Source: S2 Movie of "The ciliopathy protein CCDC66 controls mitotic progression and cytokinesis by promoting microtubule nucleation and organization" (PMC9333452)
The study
The authors examine where CCDC66, a microtubule-associated protein linked to ciliopathies and previously studied in non-dividing cells, is found in cultured human cells during the cell cycle, and test what it does there.

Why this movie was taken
It is part of the basic description of where the protein is, in living rather than fixed cells. U2OS (human osteosarcoma) cells stably express CCDC66 fused to the fluorescent protein mNeonGreen; there is no knockdown or drug treatment to alter division. Cells were incubated overnight with 100 nM SiR-tubulin, a dye that labels microtubules. Left panel: both channels merged, apparently mNeonGreen-CCDC66 in green and SiR-tubulin in magenta (colours inferred; not stated in the caption). Right panel: the green channel alone. Confocal microscopy, one image every 4 min, 40 frames. The printed clock runs from 00:00 to 02:36; it is labelled "min" but fits hours:minutes, so about 156 min in all. Scale bar 5 µm.

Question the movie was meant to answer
Where is CCDC66 in a living cell relative to the microtubules, and does its distribution change over the cell cycle?

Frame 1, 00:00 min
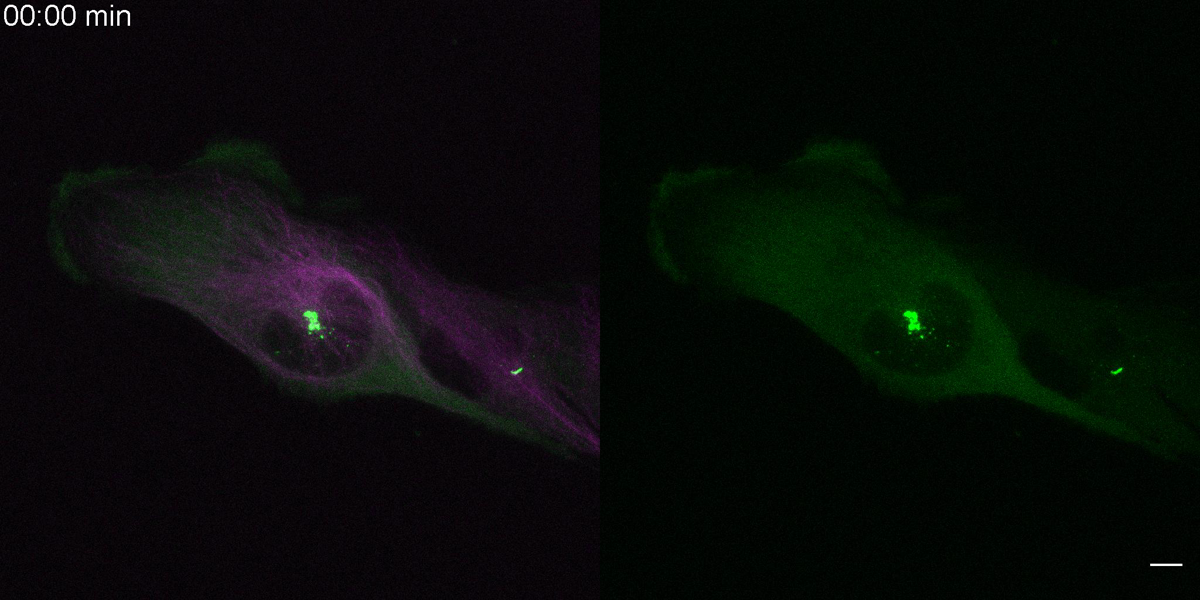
These U2OS cells organise their microtubules largely from the centrosome, a pair of centrioles in a protein matrix surrounded by small granules called centriolar satellites. In interphase this array spans the cytoplasm for transport and shape; at mitosis the cell dismantles it, separates its duplicated centrosomes and builds a spindle, then a central spindle and midbody for cytokinesis. Earlier work placed CCDC66 at centrosomes, satellites, cilia and microtubules, so following mNeonGreen-CCDC66 against SiR-tubulin tests whether it changes partners as microtubules are remodelled.

The main cell is still undivided: it is spread and elongated with broad ruffled edges, its nucleus excludes most CCDC66, and a long microtubule network wraps around the nucleus. CCDC66 is concentrated in an irregular cluster over or in a dent of the nucleus, probably the centrosome with crowded satellites, and the scattered puncta nearby fit satellites too. The rest is diffuse in the cytoplasm, without clearly tracing the microtubules, so most of the lattice seems to bind little of it now. The cell may be nearing mitosis, but one frame cannot show that. In the neighbour, CCDC66 marks a rod about 2 µm long, possibly a short primary cilium or a centriole pair; without a ciliary marker this stays open.

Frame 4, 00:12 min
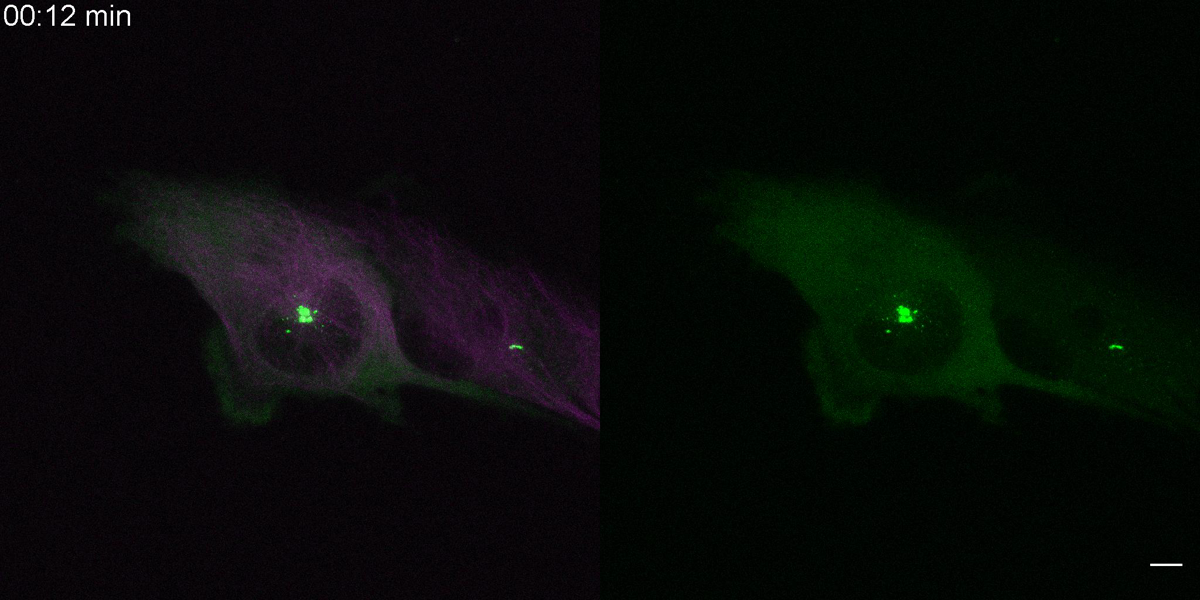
The main cell is redistributing its protrusions while still in interphase or, at most, early prophase. Its far end pulls in by roughly 9 µm after losing its ruffles, while from 8 min a new thin lamella spreads from the flank beside the nucleus. Actin probably drives this, as SiR-tubulin is scarcely seen in the new sheet. The nucleus looks a little rounder and the microtubule bundle along it looser, which could be early mitotic rounding or simply motility. The nucleus still excludes CCDC66, so its envelope is probably intact.

The CCDC66 cluster rounds up from an elongated clump about 4.4 by 2.2 µm to one about 3.7 by 3.1 µm, without clearly shrinking, and single puncta still lie up to 8 µm away. Faint microtubules radiate from it across the nucleus. This strengthens its reading as a centrosome with satellites, which in other cells travel on microtubules by dynein; the clump is probably rearranging rather than gathering more granules. No pair of separating centrosomes is visible.

The neighbour's rod keeps its length but tilts and bends, favouring a short cilium over a centriole pair.

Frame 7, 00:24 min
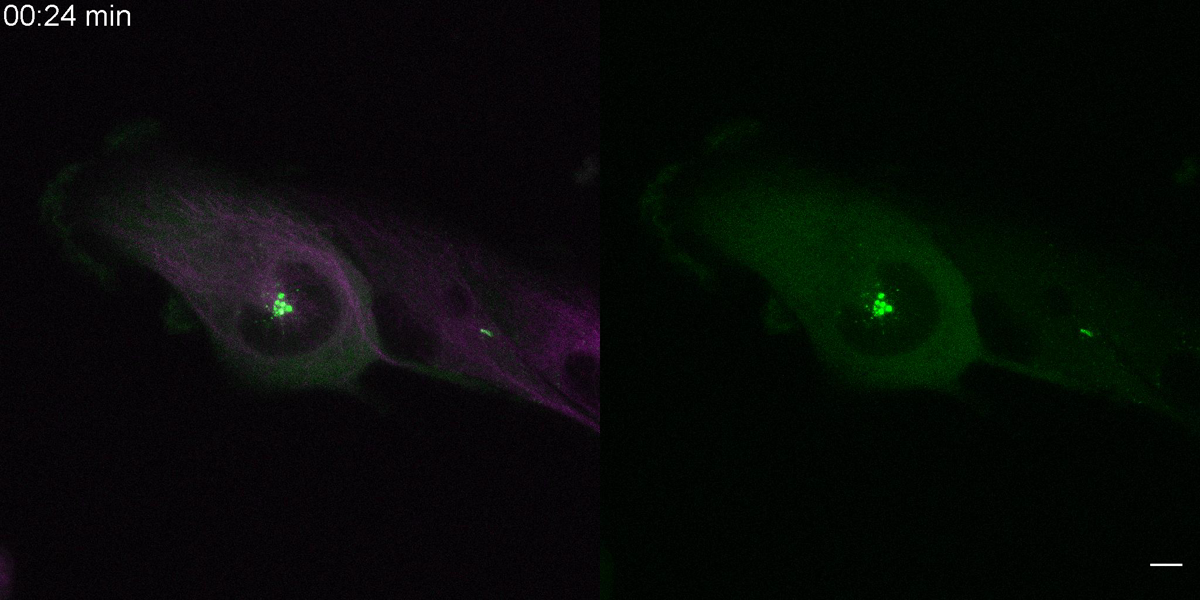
The main cell is still in interphase or at most early prophase: it is flattened, and the nucleus still excludes CCDC66, so its envelope probably holds. Its motility reverses. The flank lamella largely withdraws by 20 min, while the far end re-extends an arc of ruffles from 16 min. CCDC66 appears there without much SiR-tubulin, so actin probably drives this and the protein is probably just filling the sheet. The earlier pull-back therefore looks like protrusion turnover rather than mitotic rounding.

The CCDC66 cluster loosens slightly into several globules, each roughly 1 µm or less. They are probably clumped satellites around the centrosome, perhaps enlarged by expression of the fusion; fewer puncta lie outside. A wedge of microtubule-rich cytoplasm reaches the cluster through a notch in the nucleus, favouring a dent. In other cells dynein can create such dents before envelope breakdown, but interphase nuclei have them too. The globules do not resolve into two separating poles, and the microtubule lattice still recruits little CCDC66. The neighbour's rod persists.

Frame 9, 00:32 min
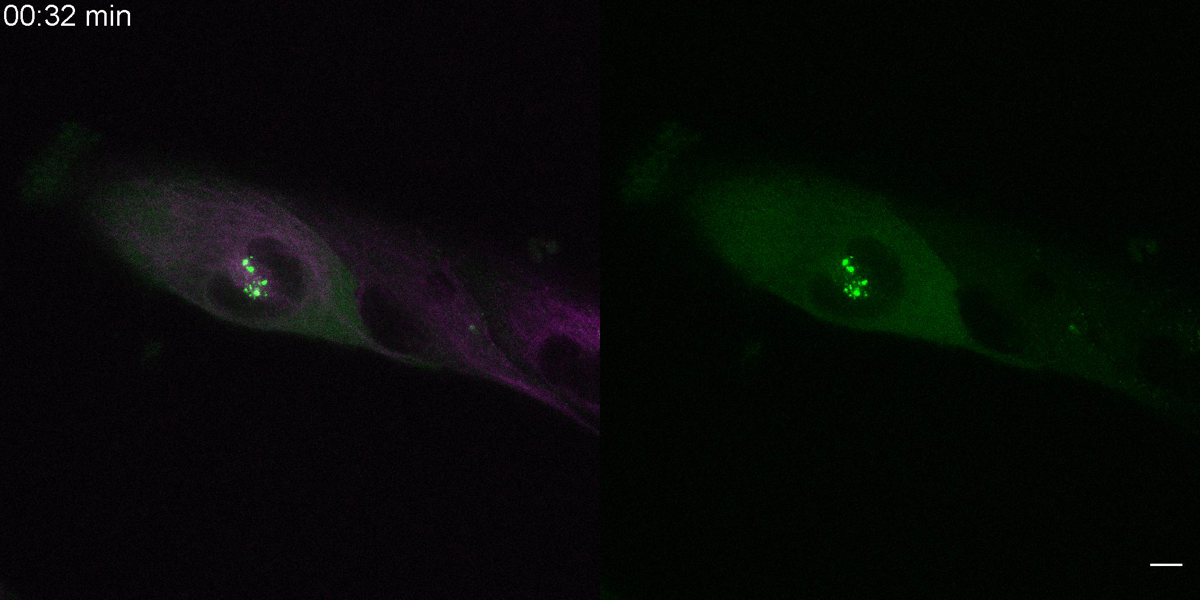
The main cell has probably entered prophase, with its duplicated centrosomes starting to separate. The CCDC66 cluster is still one clump at 28 min, but by 32 min it is two groups about 4–5 µm apart, one with two large globules and the other with more, smaller granules. Microtubules look denser around both groups and fill a groove that now nearly bisects the nucleus in this plane. In other cells kinesin-5 pushes centrosomes apart while nuclear-envelope dynein anchors them. Clumped satellites could also simply have split, as no centriole marker is present. The nucleus still excludes CCDC66, so the envelope probably holds, and the wider lattice still recruits little.

The cell narrows into a smoother spindle shape and its nucleus shifts several micrometres toward the ruffled end. This may be early mitotic retraction, though migration would look similar.

The neighbour's rod fades to a dim dot, through ciliary shortening or tilting out of focus.

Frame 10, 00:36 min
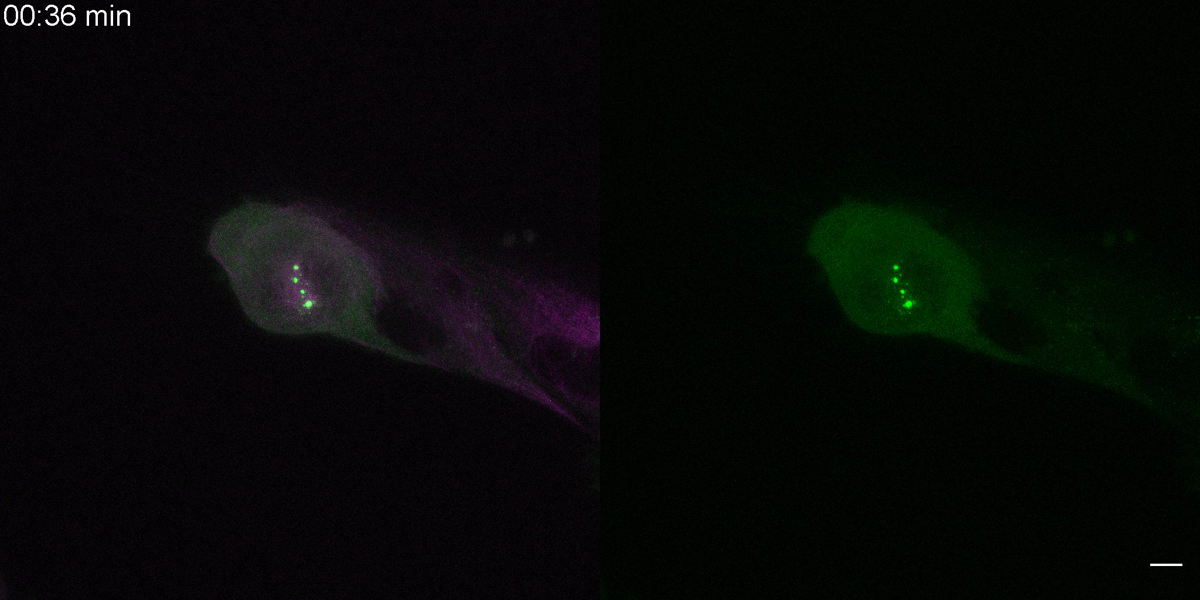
The main cell has now clearly entered mitosis, probably passing from late prophase into early prometaphase, which supports the earlier prophase reading. Within 4 min it rounds up: its far end retracts by roughly 18 µm, the ruffles vanish, and only the tail beside the neighbour stays drawn out. In other cells, weakened adhesions and RhoA-driven cortical contraction do this.

The long interphase microtubules have largely gone, leaving diffuse SiR-tubulin in the cytoplasm and a denser patch around the CCDC66 foci, probably the early spindle. The nuclear region loses its sharp edge and much of its darkness, so CCDC66 is probably leaking in as the envelope breaks down, though rounding could blur this boundary too.

CCDC66 now forms four main foci in a line about 6 µm long, with fewer granules around them. Satellites disperse in mitosis in other cells, so their clumps may be dissolving. The end foci could mark the two poles, but without a centriole marker this is unsure.

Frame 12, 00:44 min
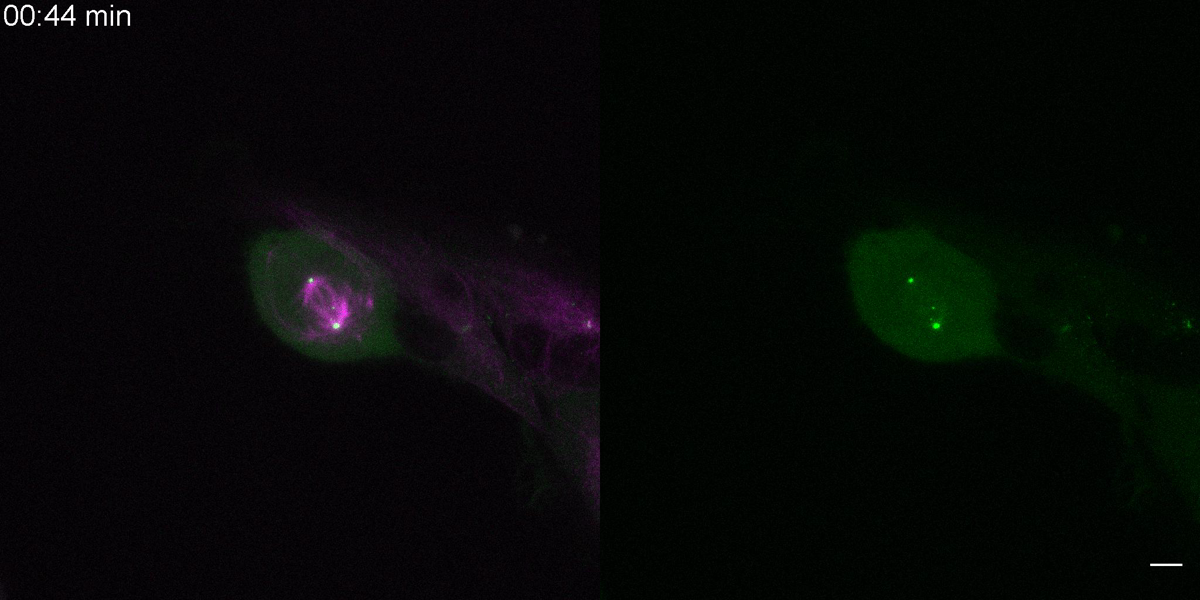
The cell is now in prometaphase: it has assembled a bipolar spindle, which confirms that the two end CCDC66 foci mark its poles. SiR-tubulin first forms a thin band between them at 40 min, then bright fibres converge on both foci by 44 min, while the poles move from about 6 to 8 µm apart. In other cells, centrosomes nucleate many of these microtubules, kinesin-5 slides them apart and dynein focuses their ends. Chromosomes are unlabelled, so their attachment and alignment cannot be judged.

The inner CCDC66 foci shrink to one, then to faint specks, and the nearby granules mostly vanish. This supports satellite dissolution, reported for CCDC66 at mitotic entry (PMC6776500), though some material may have merged into the poles, which remain unequal in brightness. Soluble CCDC66 still partly avoids the nuclear region at 40 min and fills it by 44 min, supporting envelope breakdown. By 44 min the spindle carries about 20–35% more CCDC66 than the cytoplasm, so the protein is brightest at the poles but also starts to bind spindle microtubules modestly.

The tail beside the neighbour retracts, completing much of the rounding.

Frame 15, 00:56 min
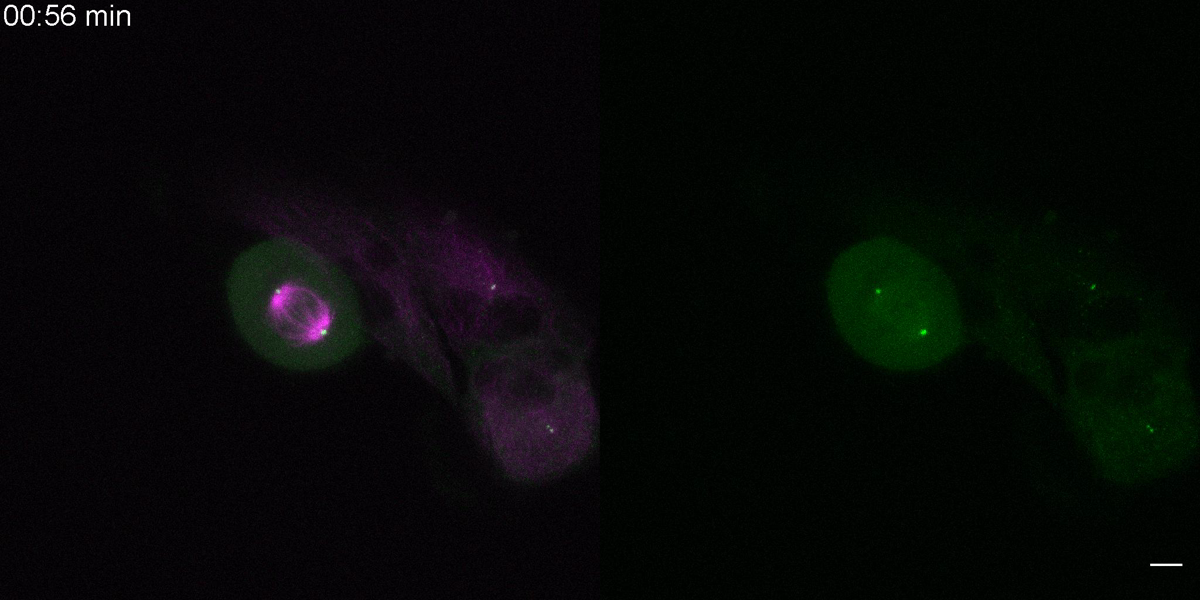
The cell matures its spindle from late prometaphase toward metaphase. The poles reach almost 10 µm apart by 48 min and then hold that spacing, which suggests that kinesin-5's outward push is now balanced by inward forces, as in other metaphase spindles. The scattered and curved microtubules outside the spindle vanish by 48 min, and the fibres fill into a smooth barrel, densest near the poles. Chromosome alignment remains unseen. The barrel turns by roughly 20°, perhaps pulled by cortical dynein on astral microtubules, while the cell becomes nearly round.

CCDC66 stays concentrated at both poles, still unequally, and the last inner specks disappear. A weaker CCDC66 signal now outlines the spindle from 48 min, about 30% above the cytoplasm overall and up to 50% above it in the microtubule-dense halves next to the poles. This is probably real binding to spindle microtubules, also reported earlier for CCDC66 (PMC6776500). Bleed-through is unlikely, since in the companion RPE1 movie an equally bright SiR-tubulin spindle without the fusion shows no such signal.

Another cell moving into view carries two CCDC66 foci about 1 µm apart, probably a centrosome pair or centriole pair. Its nucleus still excludes CCDC66, so it is not yet in prometaphase.

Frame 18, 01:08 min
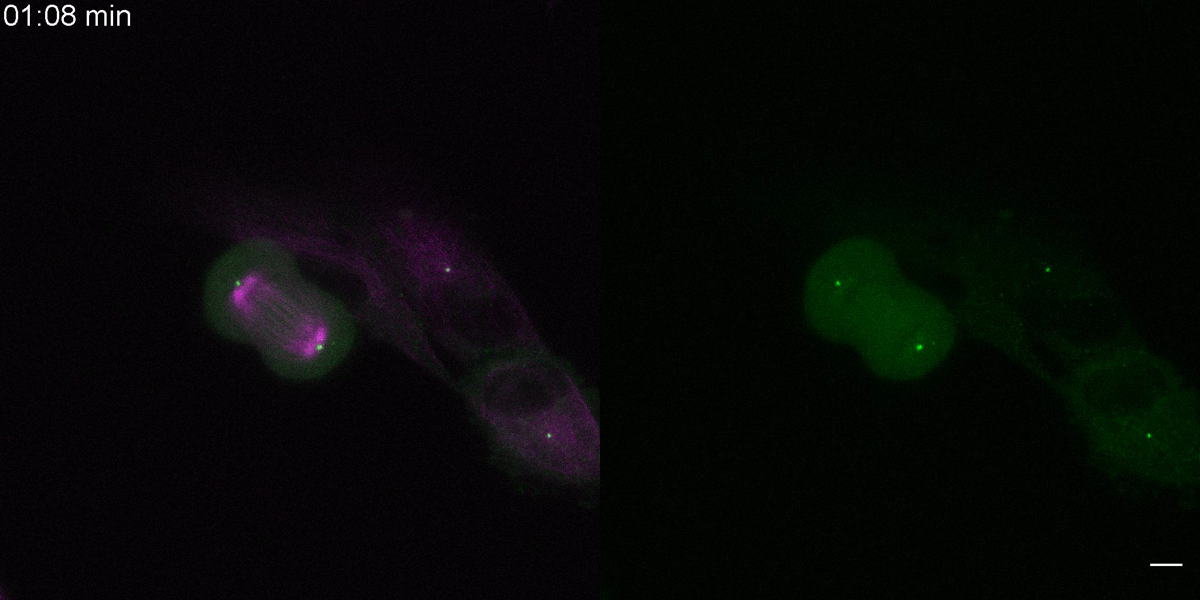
The cell passes from metaphase through anaphase and begins cytokinesis. The spindle holds about 10 µm between poles at 01:00 and lengthens slightly by 01:04, with straighter, thinner midzone fibres that may mark anaphase onset. By 01:08 the poles are about 16 µm apart, the elongated cell is pinched at its equator, and parallel microtubules span the gap between dense polar caps. In other cells, APC/C activation releases the chromatids, midzone motors and cortical dynein drive the poles apart, and centralspindlin activates RhoA for furrowing. The chromosomes remain unlabelled here.

CCDC66 stays as a focus at each pole, now at the outer edge of the dense tubulin, so it probably follows the centrosomes rather than the fibre mass. Its weaker spindle signal, still strongest near the poles at 01:04, changes place by 01:08: the zone between the caps is now about 25% brighter than the cytoplasm beyond the poles, and slightly brighter than the tubulin-dense caps. This signal is broad and does not trace the midzone bundles, so it may be weak early binding or soluble protein filling space that separating chromosomes have left.

The other cell's two foci merge into one, probably by moving closer or tilting; its nucleus still excludes CCDC66.

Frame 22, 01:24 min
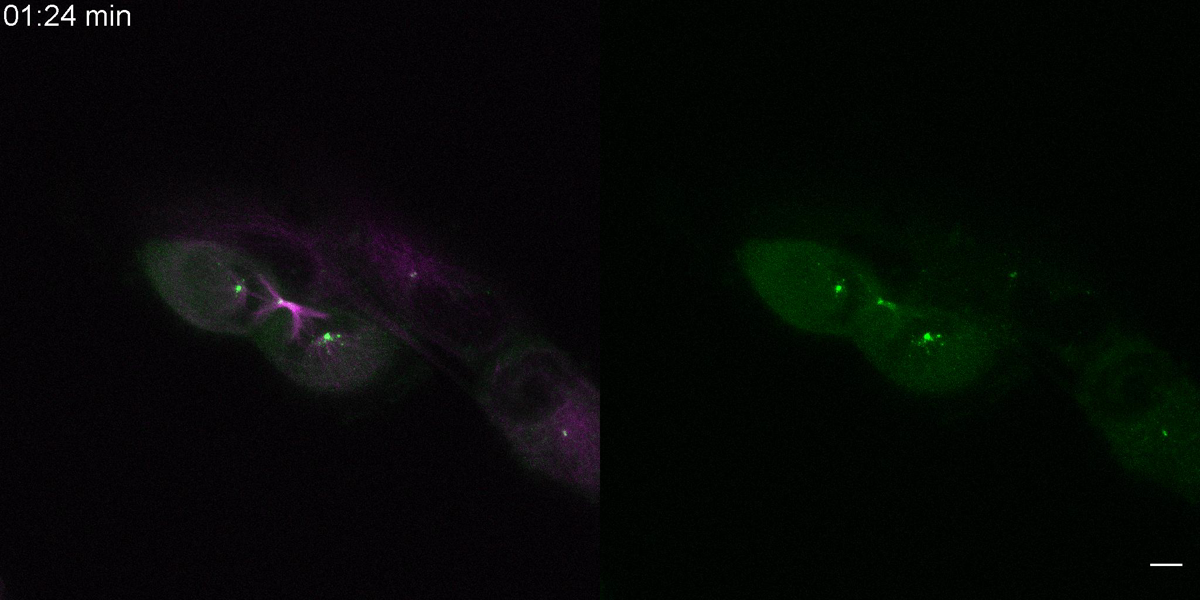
The cell finishes furrowing and enters telophase, and CCDC66 now joins the midzone microtubules. By 01:12 the furrow has squeezed the midzone into a tight hourglass bundle, and CCDC66 appears faintly at its waist. By 01:20 it lines about 3 µm of the bundle, with a bright spot toward the upper daughter and a dimmer stretch toward the lower. The equally bright polar fibres at 01:08 showed no such signal, so bleed-through is unlikely to explain it. In other cells PRC1 and kinesin motors hold these overlapping microtubules, which mature into the midbody. CCDC66 bundles microtubules in vitro (PMC12324684) and may do so here, but location alone cannot show that.

The centrosomes first draw together, from about 16 to 13 µm by 01:20, mainly because the upper one moves roughly 3 µm toward the bridge, then return to about 16 µm by 01:24 as both daughters elongate outward. Centrioles also move toward the bridge in other dividing cells (PMC2893098). The later separation suggests respreading rather than further spindle elongation. Small areas lacking CCDC66 between the poles and the bridge are probably reforming nuclei. CCDC66 granules reappear around the lower pole from 01:16, fewer and later around the upper, which fits satellites reassembling as mitotic kinase activity falls. By 01:24 microtubules radiate from the lower centrosome, with some CCDC66 along them. The daughters remain joined; abscission is not seen.

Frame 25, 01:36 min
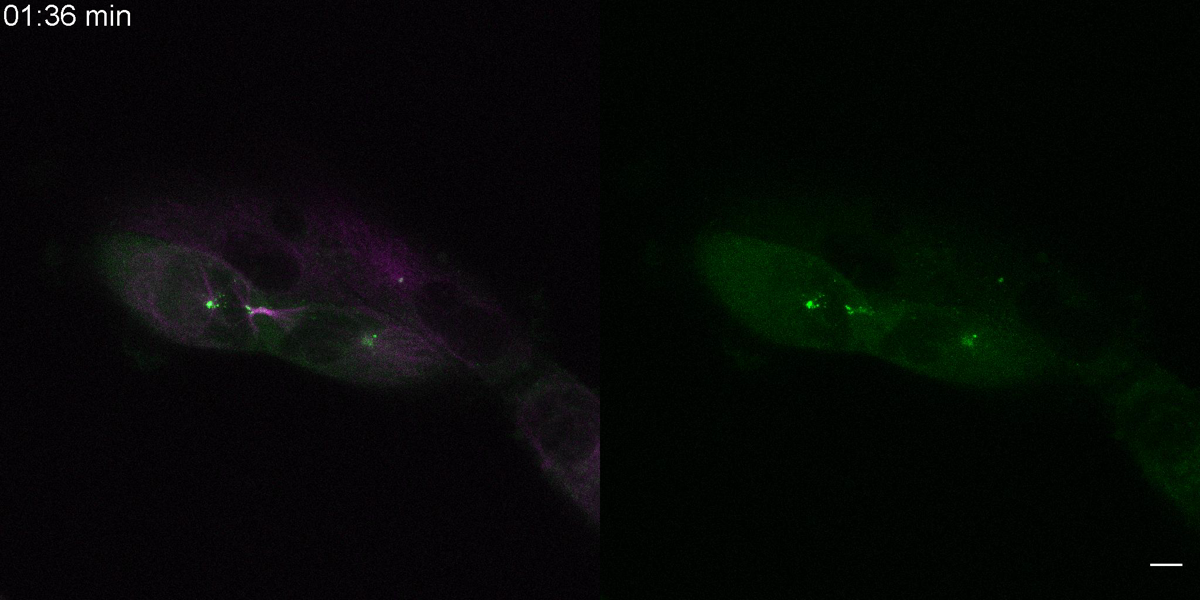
The daughters move further into telophase: they respread, rebuild nuclei and interphase-like microtubules, and stay joined by a shrinking midzone bundle. The centrosomes separate from about 16 to 26 µm as both cells elongate and flatten. Daughter migration probably drives this, since the bundle between them shortens and loses many of its splayed fibres. Areas lacking CCDC66 beside the bridge, clearest in the lower daughter, enlarge into ovals, supporting nuclear reformation with restored import and exclusion.

CCDC66 keeps covering about 3 µm of the bundle. Its bright spot splits into two or three foci where the bundle meets the upper daughter, while a dimmer stretch continues along the dense tubulin toward the lower daughter. The foci may mark one flank of the developing midbody or satellites gathering there; the dimmer stretch looks like binding to the bundle itself. CCDC66 granules gather around the upper centrosome, while the lower focus loosens into a dimmer cluster, perhaps partly by leaving focus.

Cytoplasm carrying CCDC66 but little SiR-tubulin lies beside the bundle, blurring the furrow; overlapping lamellae could explain this, but incomplete ingression remains possible. Abscission is not seen.

